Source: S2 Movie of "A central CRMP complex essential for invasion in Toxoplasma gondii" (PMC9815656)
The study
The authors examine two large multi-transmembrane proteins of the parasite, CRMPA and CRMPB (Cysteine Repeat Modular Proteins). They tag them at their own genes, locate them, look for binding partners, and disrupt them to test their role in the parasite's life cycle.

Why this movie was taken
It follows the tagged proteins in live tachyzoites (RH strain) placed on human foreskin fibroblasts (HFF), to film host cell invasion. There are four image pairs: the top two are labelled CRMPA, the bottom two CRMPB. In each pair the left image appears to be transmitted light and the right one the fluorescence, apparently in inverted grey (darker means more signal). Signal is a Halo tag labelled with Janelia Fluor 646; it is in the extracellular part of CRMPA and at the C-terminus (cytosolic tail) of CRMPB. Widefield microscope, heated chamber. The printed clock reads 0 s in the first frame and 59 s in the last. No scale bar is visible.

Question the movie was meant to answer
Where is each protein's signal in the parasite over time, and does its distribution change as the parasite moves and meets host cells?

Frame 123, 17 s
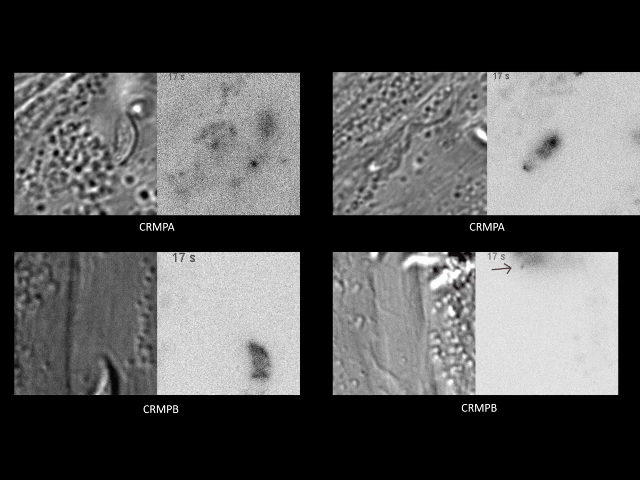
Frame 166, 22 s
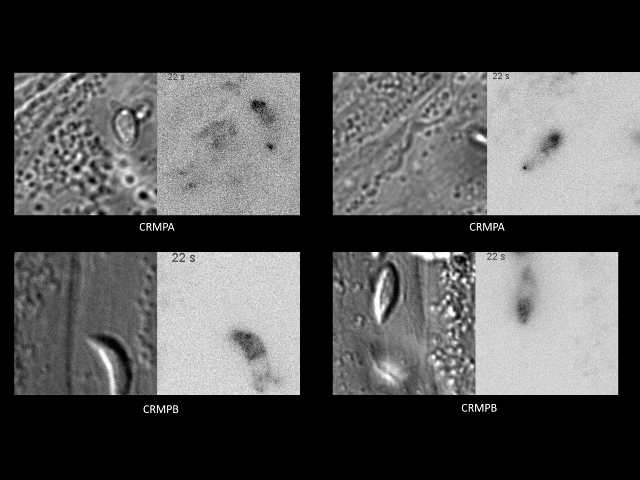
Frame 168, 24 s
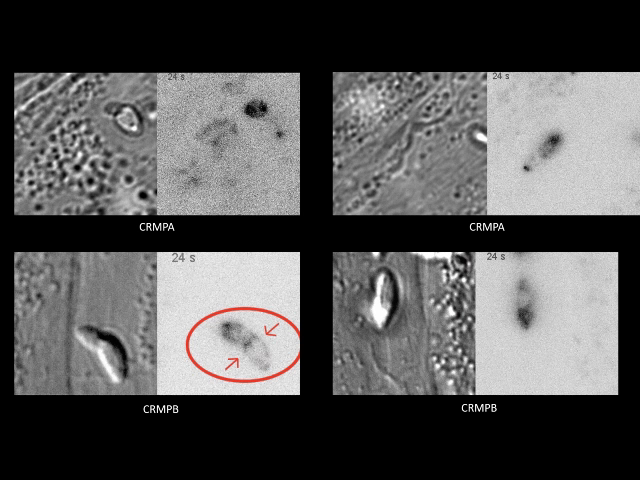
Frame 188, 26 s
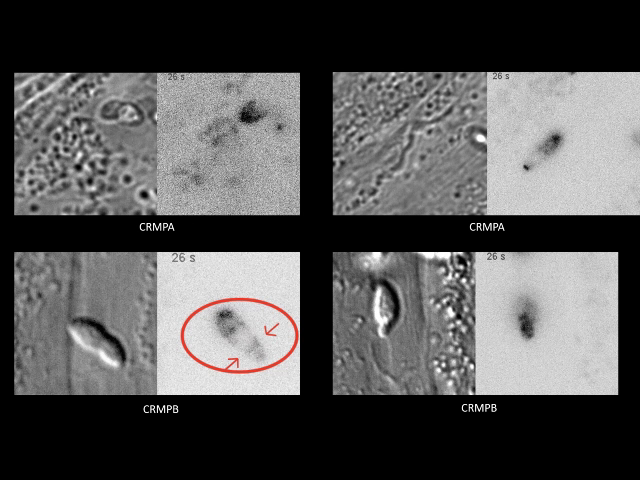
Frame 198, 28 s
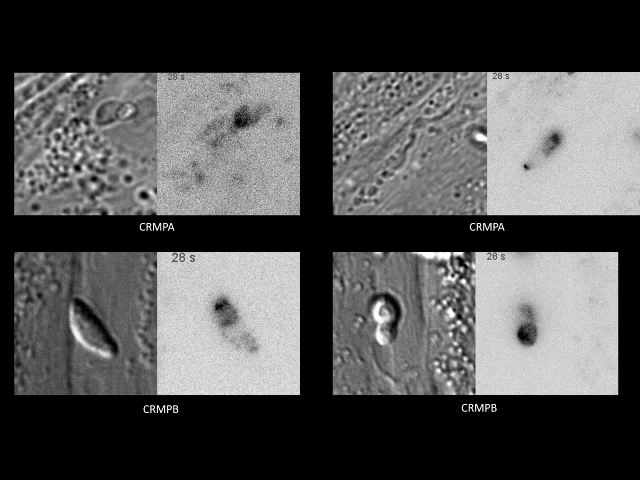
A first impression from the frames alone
CRMPA carried on the rear tip is left outside the host and persists. The frames show a compact CRMPA dot on the rear as the parasite pivots and moves (17-22 s) and follows the body during entry (24-28 s). It then stops while the parasite moves on, and the gap remains to 59 s. The pole and fate differ from the front pool, most of which goes in. A soluble product should disperse within seconds, so a membrane remnant, a trail, or an ectodomain bound to the host or substrate is more likely (inference). MIC2 is known from other work to move rearward and be shed, but a stationary CRMPA remnant after entry is not explained by the background. It might report backward flow of surface CRMPA, or a posterior pool that never passes the junction.

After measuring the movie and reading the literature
Invasion protein dot stays outside the host
In one of two filmed Toxoplasma parasites, a small dot of the invasion protein CRMPA that was already on the rear tip is left about a third of a body length behind as the parasite appears to enter a human cell, and stays there for the last half minute; the source paper already shows much the same in fixed cells and mentions it in its text.

What cannot be tested comes first: the movie has no junction marker, membrane dye, depth or untagged control, and clear separation is seen in one of two CRMPA parasites.

CRMPA belongs to a complex Toxoplasma needs for entry. The first reader saw a CRMPA dot ride the rear of one parasite and stay behind. The pixels support that. In the upper-left panel the dot appears at the rear at 15 s and follows it to 28 s, at 15-36 times local noise. At 24-28 s the transmitted-light image shows an entry-like waist, with a flat front half and a bright rear bulb. The dot is at the back of the bulb, about 20 pixels behind the waist. It then stays within about a pixel until 59 s, while the rear edge retreats to leave a 12-16 pixel gap, roughly 2 micrometres for an assumed 6-7 micrometre body. Host drift is too small to explain this.

Some measurements go the other way. The dot lost about half its signal between 19 and 28 s, before separating. At one time point it lay 12 pixels off the outline. In the second CRMPA parasite a rear dot exists before entry, but is not resolved while the parasite stands upright. The later dot forms within about 3 pixels of where the bright pool stood, brightens over the next frames, and never separates. That cell fits the paper's idea of signal left at the entry point equally well. Neither CRMPB parasite leaves a dot; two are too few to interpret.

The source paper has most of this. Its legend notes basal signal before and after invasion; its text reports trails from Halo-CRMPA and suggests cleavage. Figure 2D arrows a detached dot and Figure 2E scores CRMP outside RON2 in about a fifth of parasites; Figure S4D repeats it for CRMPB. In Figure 2D the dot carries the extracellular tag, the cytosolic tag and CRMPB. If the live dot is the same thing, a membrane-bound remnant fits better than a free ectodomain (inference).

What the movie adds is order, in one parasite: rear tip first, waist later, dot then left. Rearward capping and shedding are known for MIC2, beads, antibody and lipid, and the apical CRMP dot vanishes when the junction forms. So the observation is real, mostly reported, and its cause untested. Live two-colour CRMPA with a junction marker and membrane dye would decide.

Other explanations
(a) Cleaved ectodomain stuck to host or substrate, about 17%. For: the paper suggests cleavage because Halo-CRMPA, not C-terminal CRMPB-Halo, left trails; 0 of 2 CRMPB cells leave a dot. Against: Fig 2D dot carries HA and CRMPB, though in another, fixed cell; 2 CRMPB cells are too few, as about 21% have CRMPB outside RON2 (read off Fig 2E).
(b) CRMPA gathered at the junction and left at the closure point, the paper's reading of fixed images, about 8% for the first cell but open for the second. For, in the second cell: its post-entry dot (38-39,67) lies within about 3 px of the bright pool before entry (40-41,66), no separate rear dot is resolved at tp3-5, and the dot peak rises 56, 96, 157 at tp7-9. Against, in the first: dot precedes the waist, lies about 20 px behind it and does not grow.
(c) Still tethered to the parasite, about 12%. For: dot and body shift together in the second cell; a thin tether would be invisible. Against: fixed dot, background gap, retreating rear in the first.
(d) Dye debris or host autofluorescence, about 3%. Against: it moved with the rear for about 13 s. No untagged control.
(e) Drift, focus or repeats: excluded for the stop and gap.

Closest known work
Nearest: PMC9815656 (source, opened). Same: basal CRMP live, detached and outside-RON2 dots in fixed cells, trails. Left as new: the order in one live parasite (rear tip first, then waist, then stationary dot).
PMC9670195 (opened, passages): fixed series of CRMPa/b with RON5; apical dot vanishes once the junction forms. No posterior remnant in passages returned.
PMC2858701 (opened, passages): MIC2 goes from apex to posterior pole and is shed by proteolysis. Same direction and fate, different protein.
PMC6611640 (opened, passages): beads cap at the rear in about 25 s; antibody and labelled lipid cap at the base or lie in trails; fountain-flow model. Same kind of process, no CRMP.
PMC10690463 (opened, passages): CRMPb among calcium-dependently secreted proteins; no rear dot.
PMC3406075 (not opened, abstract only): TRAP moves posteriorly and is shed in sporozoites.

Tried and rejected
Drift: too small, shifted control recovered. Repeated frames: collapsed. Dot-to-pool distance as proof of separation: rejected because tilt changes it; DIC rear edge used. Second CRMPA cell as a second detachment or as support for the order: rejected; dot-pool distance stays about 31-35 px from tp9, no gap, and its dot forms where the pool stood before entry. CRMPB absence as proof of cleavage: rejected, n=2. First peak detector failed to mask CRMPB bodies; rerun with a proper mask, which itself misses the known dot in 2 of 8 time points. S1 Data not accessible; percentages read from the figure. Searches showed no paper following this dot live.

